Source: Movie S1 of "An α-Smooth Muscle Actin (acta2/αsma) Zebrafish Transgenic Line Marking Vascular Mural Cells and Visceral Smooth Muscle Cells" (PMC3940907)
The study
The authors make transgenic zebrafish in which acta2 promoter and first-intron sequences drive EGFP or mCherry, and use them to follow mural cells (pericytes and smooth muscle cells, the support cells on the outside of blood vessels) in living embryos and larvae.

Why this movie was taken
It follows mural cells on vessels of the ventral head, the ventral aorta and aortic arch vessels, in a live double-transgenic embryo from 102 hours post-fertilization; no other treatment is described. Red is kdrl:mCherry, marking endothelial cells and so the vessels; green is acta2:EGFP, marking mural cells. Single merged panel, confocal; stacks are shown as maximum-intensity projections. The embryo is mounted in low-melt agarose in a heated chamber. Stated length is 12 h, with images every 60 min; the file has 14 frames, so exact frame times are unsure. No clock, labels or scale bar are visible in the frames supplied.

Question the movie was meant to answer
How do acta2:EGFP-expressing cells on blood vessels behave over about half a day, in position, shape and number?

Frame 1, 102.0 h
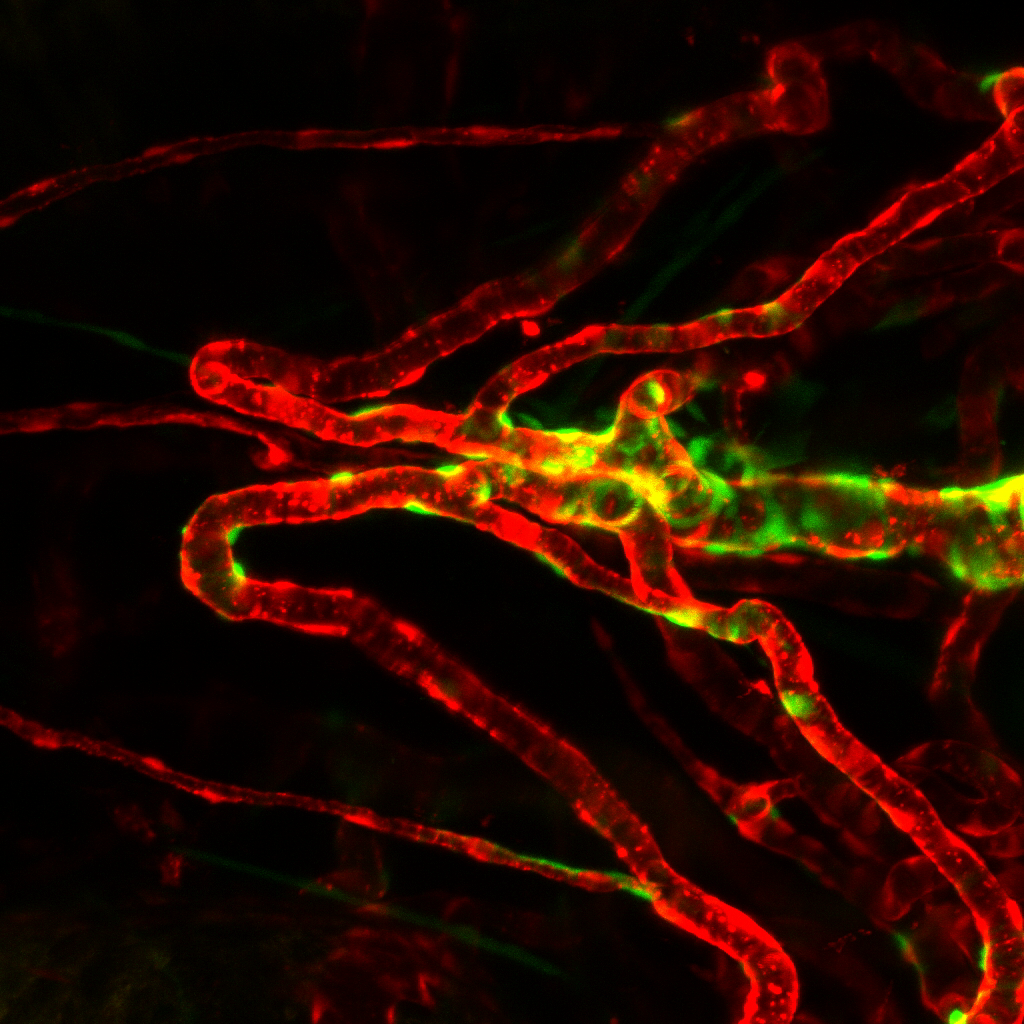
The ventral aorta carries blood forward from the heart's outflow tract and distributes it to the paired arch arteries of the jaw and gills. Its wall has two layers: an endothelial tube, marked by kdrl:mCherry, and mural cells outside it, marked by acta2:EGFP. In zebrafish, ventral aortic mural cells come mainly from neural crest, switch on acta2 soon after they appear and mostly lack pdgfrb (PMC8537713), so the usual PDGF-B recruitment route may matter less here. Mural cells in general stabilise the wall and help it bear pulsatile pressure. EGFP reports acta2 promoter activity, so a newly bright cell could be newly differentiated rather than newly arrived. The movie asks whether these cells move, change shape or increase in number.

At 102 h, the endothelial network is already built, with continuous, open tubes, while mural coverage is partial and graded. Mural cells nearly ensheathe the ventral aorta and cluster where the arches branch off, probably because pressure is highest and recruitment earliest there. Farther out they sit singly, as flattened bodies pressed against the endothelium, including two on the inner curve of a hairpin-looped artery. Long stretches of the arch arteries and most thin vessels show little or no EGFP, though one thin vessel carries two bright bodies: an elongated one along its wall and a second at its mouth on a larger artery. The faint straight fibres off the vessels are probably non-vascular acta2-expressing cells, perhaps muscle.

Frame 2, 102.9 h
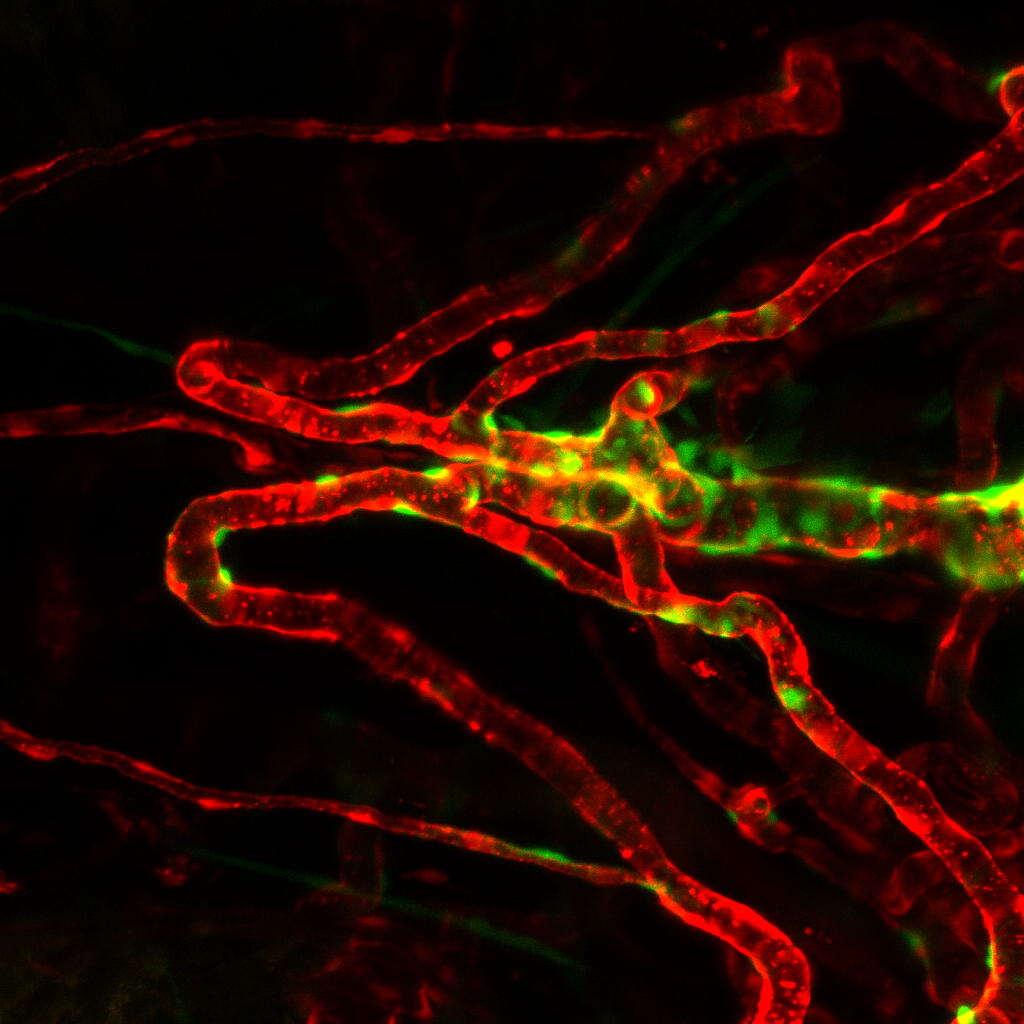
Most mural cells hold their places on the arteries while the arteries themselves shift. The hairpin loops and front of the aortic tree move forward and some outer arch segments move slightly back, probably through a change in jaw posture, settling of the embryo or growth. Most acta2:EGFP cells travel with their endothelium: the pair on the hairpin's inner curve and the single cells along the proximal arch keep their order and approximate spacing, so they are attached to the wall. None clearly divides or is lost.

The exception is on the thin vessel. The elongated cell's EGFP gathers into a shorter, thicker body that stays put, while the second body, at the vessel's mouth, slides toward the parent artery by more than the junction itself moves. Its trailing EGFP fades, so a gap opens between the two. A cell body moving along the wall and drawing in its rear would explain this, though a depth change could add to the dimming.

Outside the vessels, a spiky kdrl:mCherry-positive body near the arch bend moves by more than an artery's width in this hour, far beyond the tissue shift, so it is probably a motile cell. On the other side, a rounded mCherry-positive body shifts toward the arch artery, and another beside the aorta disappears from its place.

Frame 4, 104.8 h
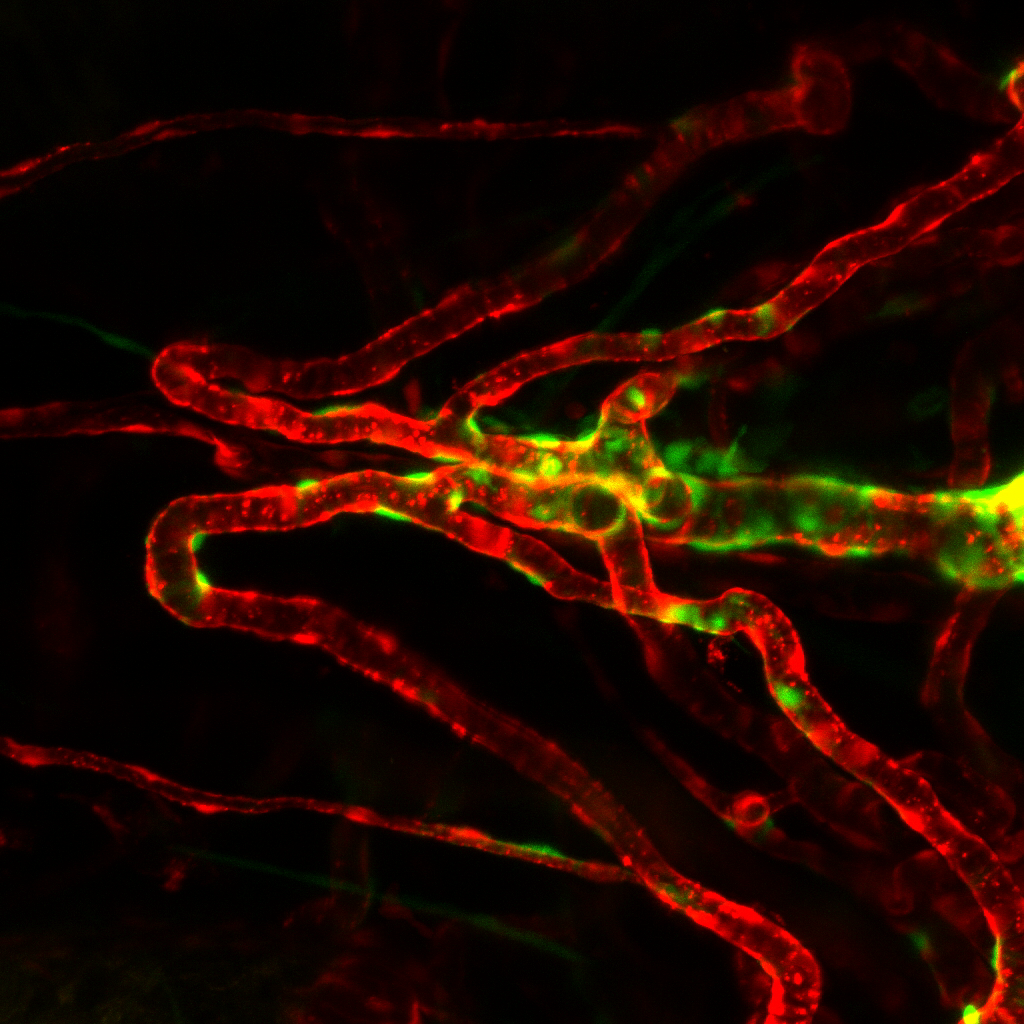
One mural cell body changes vessels while the rest are carried with the arterial tree. On the thin vessel, the EGFP-positive body that lay at the mouth slides on and now lies on the wall of the larger parent artery; it moves by roughly two-thirds of its own length while the junction hardly moves. It dims as it goes, perhaps because it spreads or turns to a deeper face. Its intermediate position in the middle hour favours one body moving over two cells changing brightness; it may be shifting within a cell that already straddled the junction. The neighbouring elongated cell keeps its position and thick body.

The hairpins and front branch points advance again over both hours, the second step about half the first, while the aorta's heart end moves less than half as far. A slowing shift suits jaw relaxation or settling of the mounted embryo at least as well as growth. The hairpin's inner-curve pair keeps its spacing, and no traceable mural cell clearly divides or disappears.

The rounded kdrl:mCherry-positive body beside the far arch artery breaks into smaller spheres and is gone by the last frame, which suits a dying cell being fragmented and cleared. The separate spiky body near the arch bend changes outline, turns grainy and comes to lie just under the bend, so it is still moving. The mapped vessels stay continuous.

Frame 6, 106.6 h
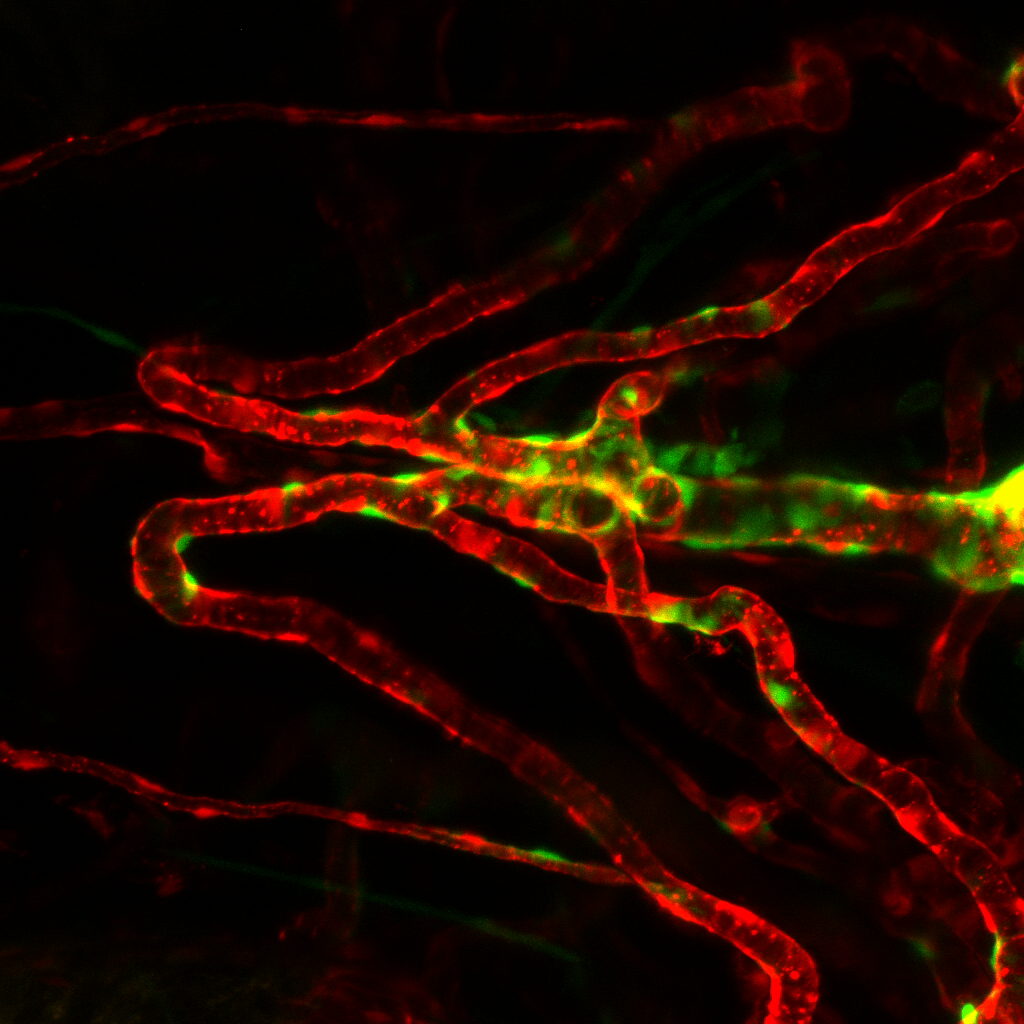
The mural cells now ride with a slower-shifting arterial tree, and none clearly migrates, divides or is lost. The hairpins and the fork of the front arteries move forward together by similar amounts, the arch openings farther back about half as far, and the heart end least. The hairpin pair keeps its spacing, so these cells are displaced with the endothelium they grip. The cell body that had slid onto the parent artery of the thin vessel stays there, so its movement has stopped or become too small to see, and the elongated cell on the thin vessel also holds its place.

Beside the aorta, a thin extension from the EGFP-positive cluster shortens and dims; at the end only its tip stands out, still near its earlier place. A retracting process would do this, but the persistent tip fits equally well a shaft that has tilted or dropped out of view.

The grainy kdrl:mCherry-positive body under the arch bend first rounds, then becomes branched against the artery wall. Because it has been followed here from the start, it is not a remnant of the rounded body that broke up on the other side. Its earlier travel and its changing outline fit a motile phagocyte carrying endothelial debris, although no macrophage marker is present to decide.

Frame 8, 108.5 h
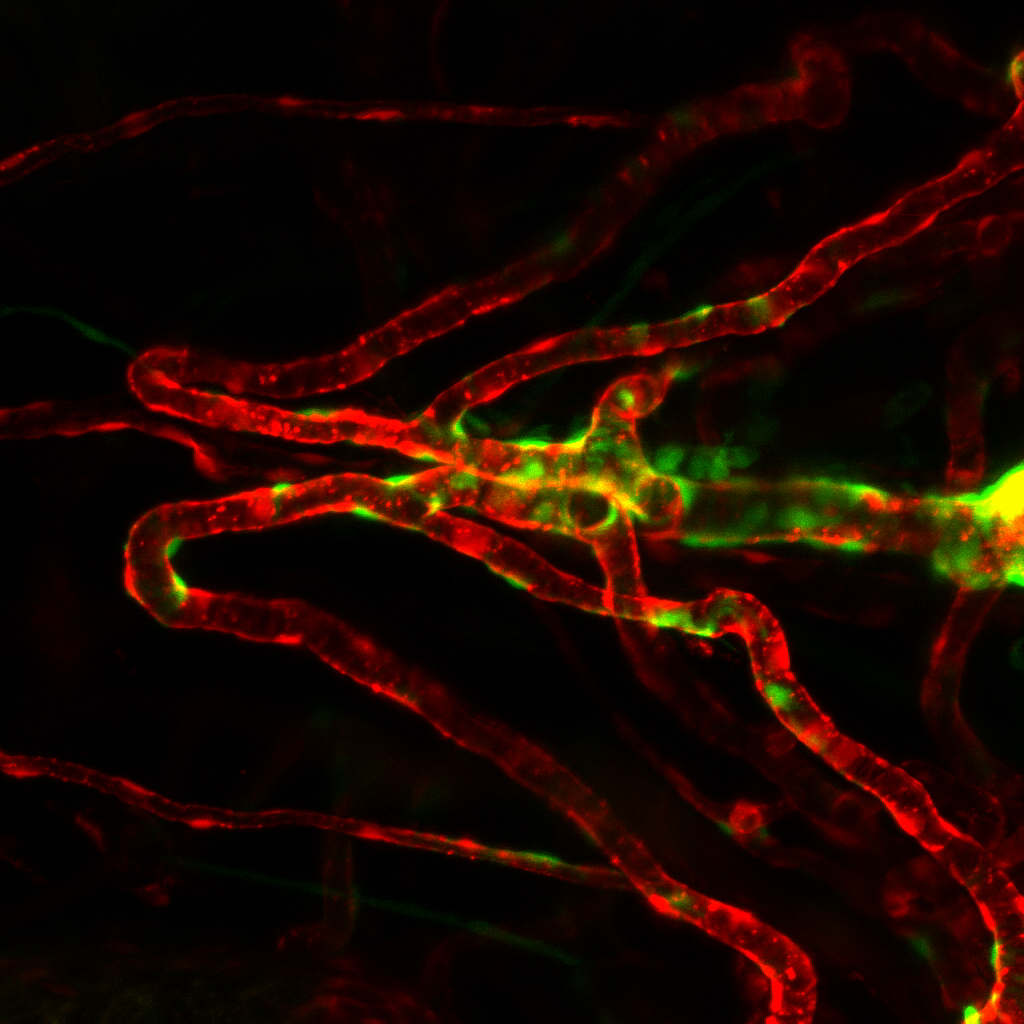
The mural cells keep their positions on the endothelium for another two hours while the arterial tree shifts forward. The hairpins advance by slightly less than before, the front branch points move about half as far, and the heart end stays fixed. The acta2:EGFP pair on the hairpin's inner curve and the cells along both proximal arches keep their order and spacing, with no clear division, loss or new bright cell, so existing coverage is probably being maintained.

The thin vessel's elongated cell stays put and keeps its thickness, but its body becomes dimmer, so EGFP may be spreading along the wall. The body on the parent artery has become compact and rounded at its new site.

The process beside the aorta is visible at full length again in the first hour, then weakens. Its earlier shortening was therefore not a simple retraction, and tilt, depth or repeated extension could explain it. The EGFP-positive cells that bear it look like separate bodies standing off the endothelium, so they may not be mural cells of the aorta.

The grainy kdrl:mCherry-positive body darts forward from the arch bend by about an artery's width and then returns, while the artery barely moves. That excursion is too local for tissue drift and strengthens the case for a motile cell.

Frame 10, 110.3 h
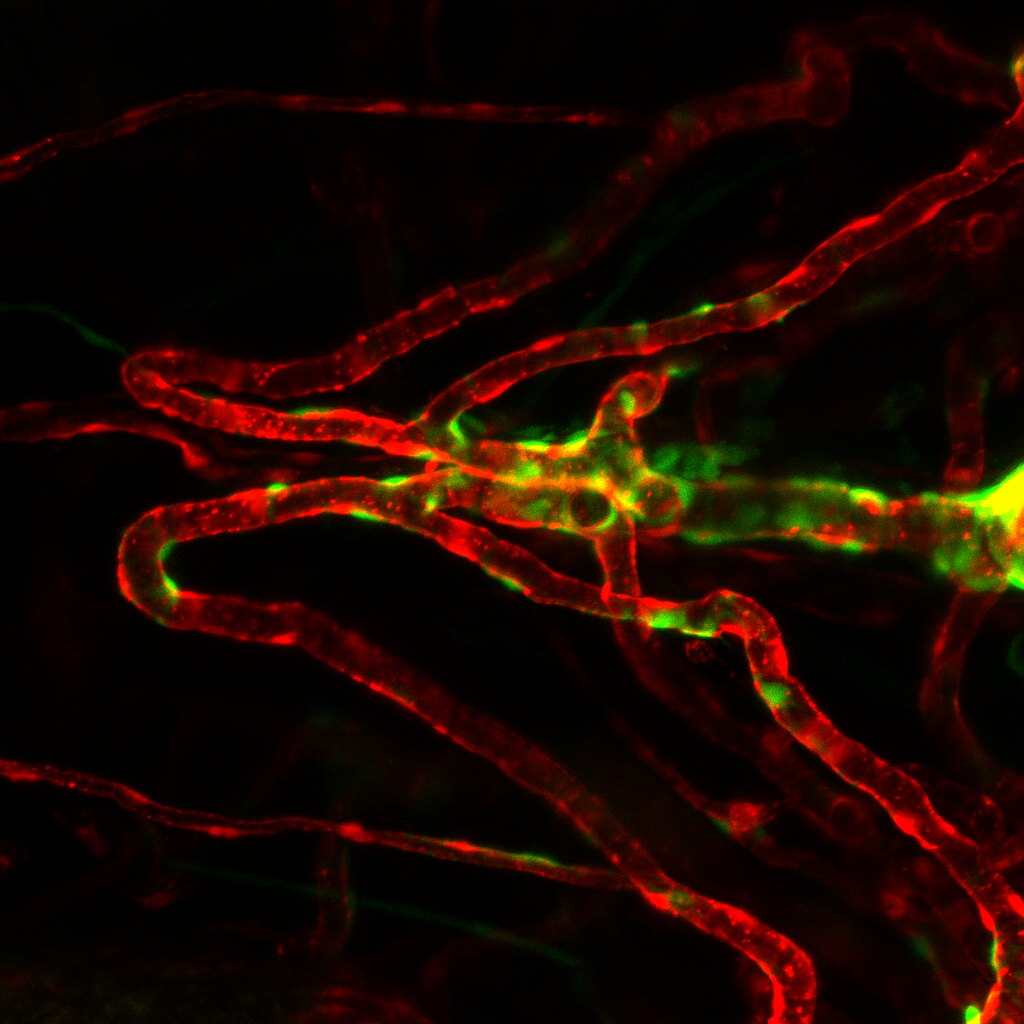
The mural cells remain attached and the artery tree still creeps forward, so coverage continues to be maintained without visible migration. Both hairpins advance by another small step while the aorta's heart end stays fixed. The acta2:EGFP pair on the hairpin's inner curve moves with the bend, and the cells along the proximal arches keep their order, with no clear division, loss or new cell. The thin vessel's elongated cell and the rounded body on its parent artery both hold their places.

On the same thin vessel, an elongated kdrl:mCherry thickening gathers into a compact bulge by the last frame, perhaps an endothelial cell body rounding or shifting.

The grainy kdrl:mCherry-positive body at the arch bend is rounded and stands clear of the wall, now staying in one place. A phagocyte that has settled with its load would fit, though this is unproven; in the larval zebrafish brain, microglia migrate to and engulf dying endothelial cells (PMC6031709).

Beside the aorta, the thin EGFP-positive process shrinks to a stub and is gone by the last frame, and the cells merge in outline into a straighter-edged sheet. The change is gradual from hour to hour, which fits reshaping or slow tilting of the cells better than random pulsation during scanning.

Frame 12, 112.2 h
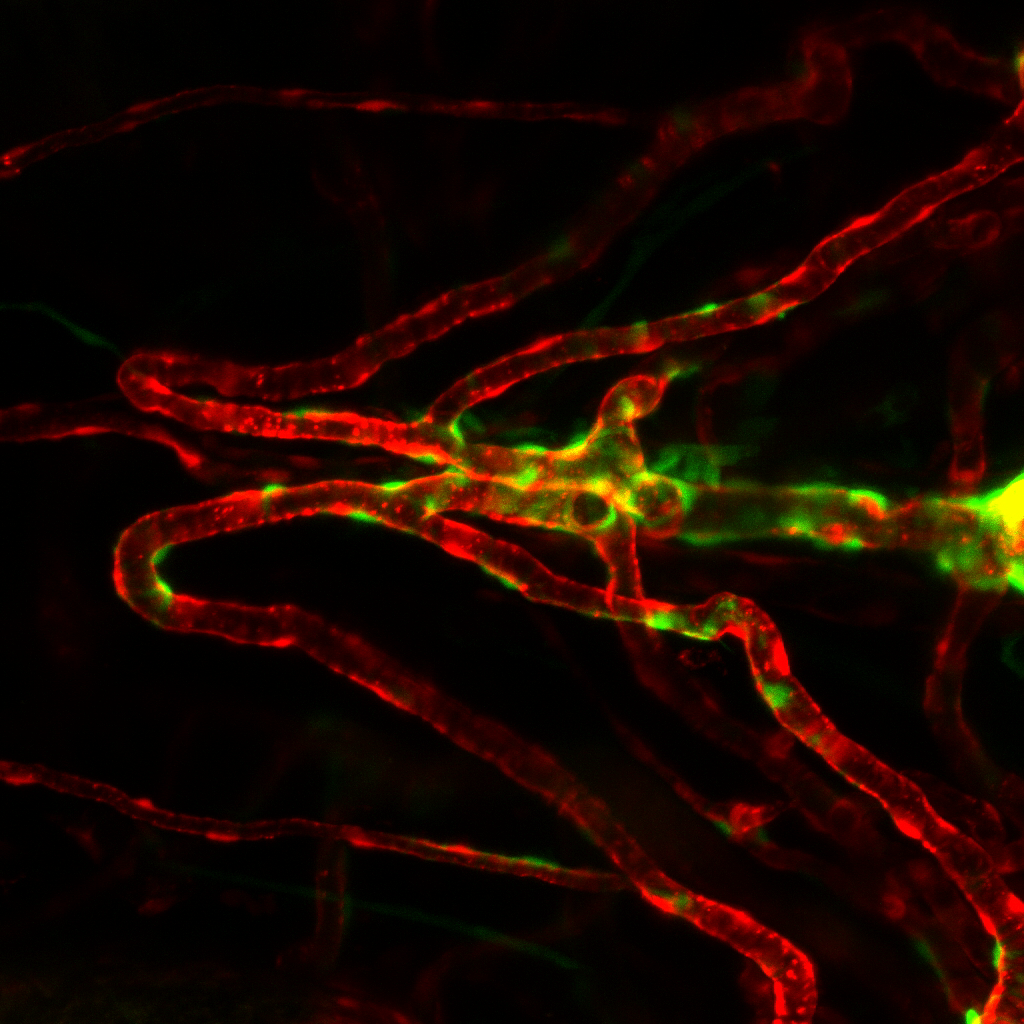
A new bright spot of acta2:EGFP appears on the outer crest of the arch bend, while the neighbouring mural cells keep their places. That stretch of wall carried only diffuse EGFP; in the first hour its peak rises by about three-quarters and stays up, while the single cell farther along the arch hardly changes. A mural cell gathering its body there, a cell turning up its acta2 promoter, or one turning into a brighter orientation could each do this, so it is not proof of an added cell. It does show that coverage at the bend is still being remodelled.

Elsewhere the wall looks stable. Both hairpins move slightly forward and the aorta's heart end stays nearly put. The pair on the hairpin's inner curve rides with the bend, and the other cells along the proximal arches keep their order, with no clear division or loss. The two EGFP-positive bodies at the thin vessel and its parent artery hold their places.

The kdrl:mCherry bulge on the thin vessel spreads out again, so the endothelial rounding was transient. The small endothelial rings near the outer arches, probably vessels seen end-on, keep open lumens.

The grainy mCherry-positive body at the arch bend closes into a small ring of specks, then loosens and flattens while staying in place, consistent with a cell or debris cluster changing shape.

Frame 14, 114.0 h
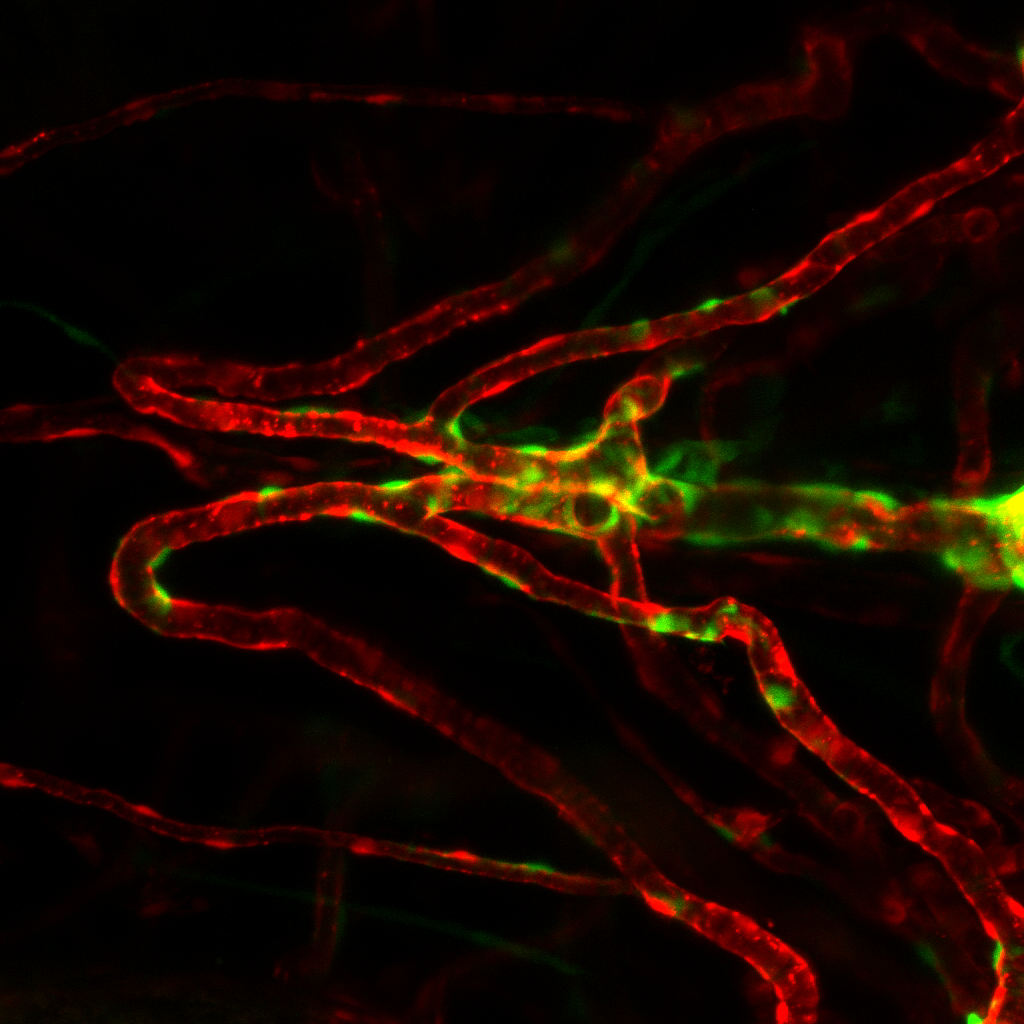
The bright acta2:EGFP spot at the crest of the arch bend grows stronger and stands out as a compact body, still joined by fainter strands to the cells on either side. Its persistence makes a passing flicker unlikely. A cell body gathering there or rising acta2 activity are the best guesses, but without a nuclear marker an added cell cannot be claimed.

The other traceable mural cells finish the recording on the same stretches of endothelium. Both hairpins creep forward slightly, while the aorta's heart end drifts slightly back. The acta2:EGFP pair on the inner curve goes with its bend, although the forward cell of the pair now looks longer and dimmer; the single cells along the proximal arches and the bodies at the thin vessel keep their places. Because most cells keep their order as the arteries shift, adhesion to the vessel wall or its matrix probably holds them. No division or loss is clear.

The small endothelial rings near the outer arches remain open; one loses its full outline for an hour and is round again at the end, probably through tilt or movement.

At the arch bend, the grainy kdrl:mCherry-positive body first compacts, then disperses into faint specks. This fits debris being broken up, inside or outside a phagocyte, or a cell moving out of depth.

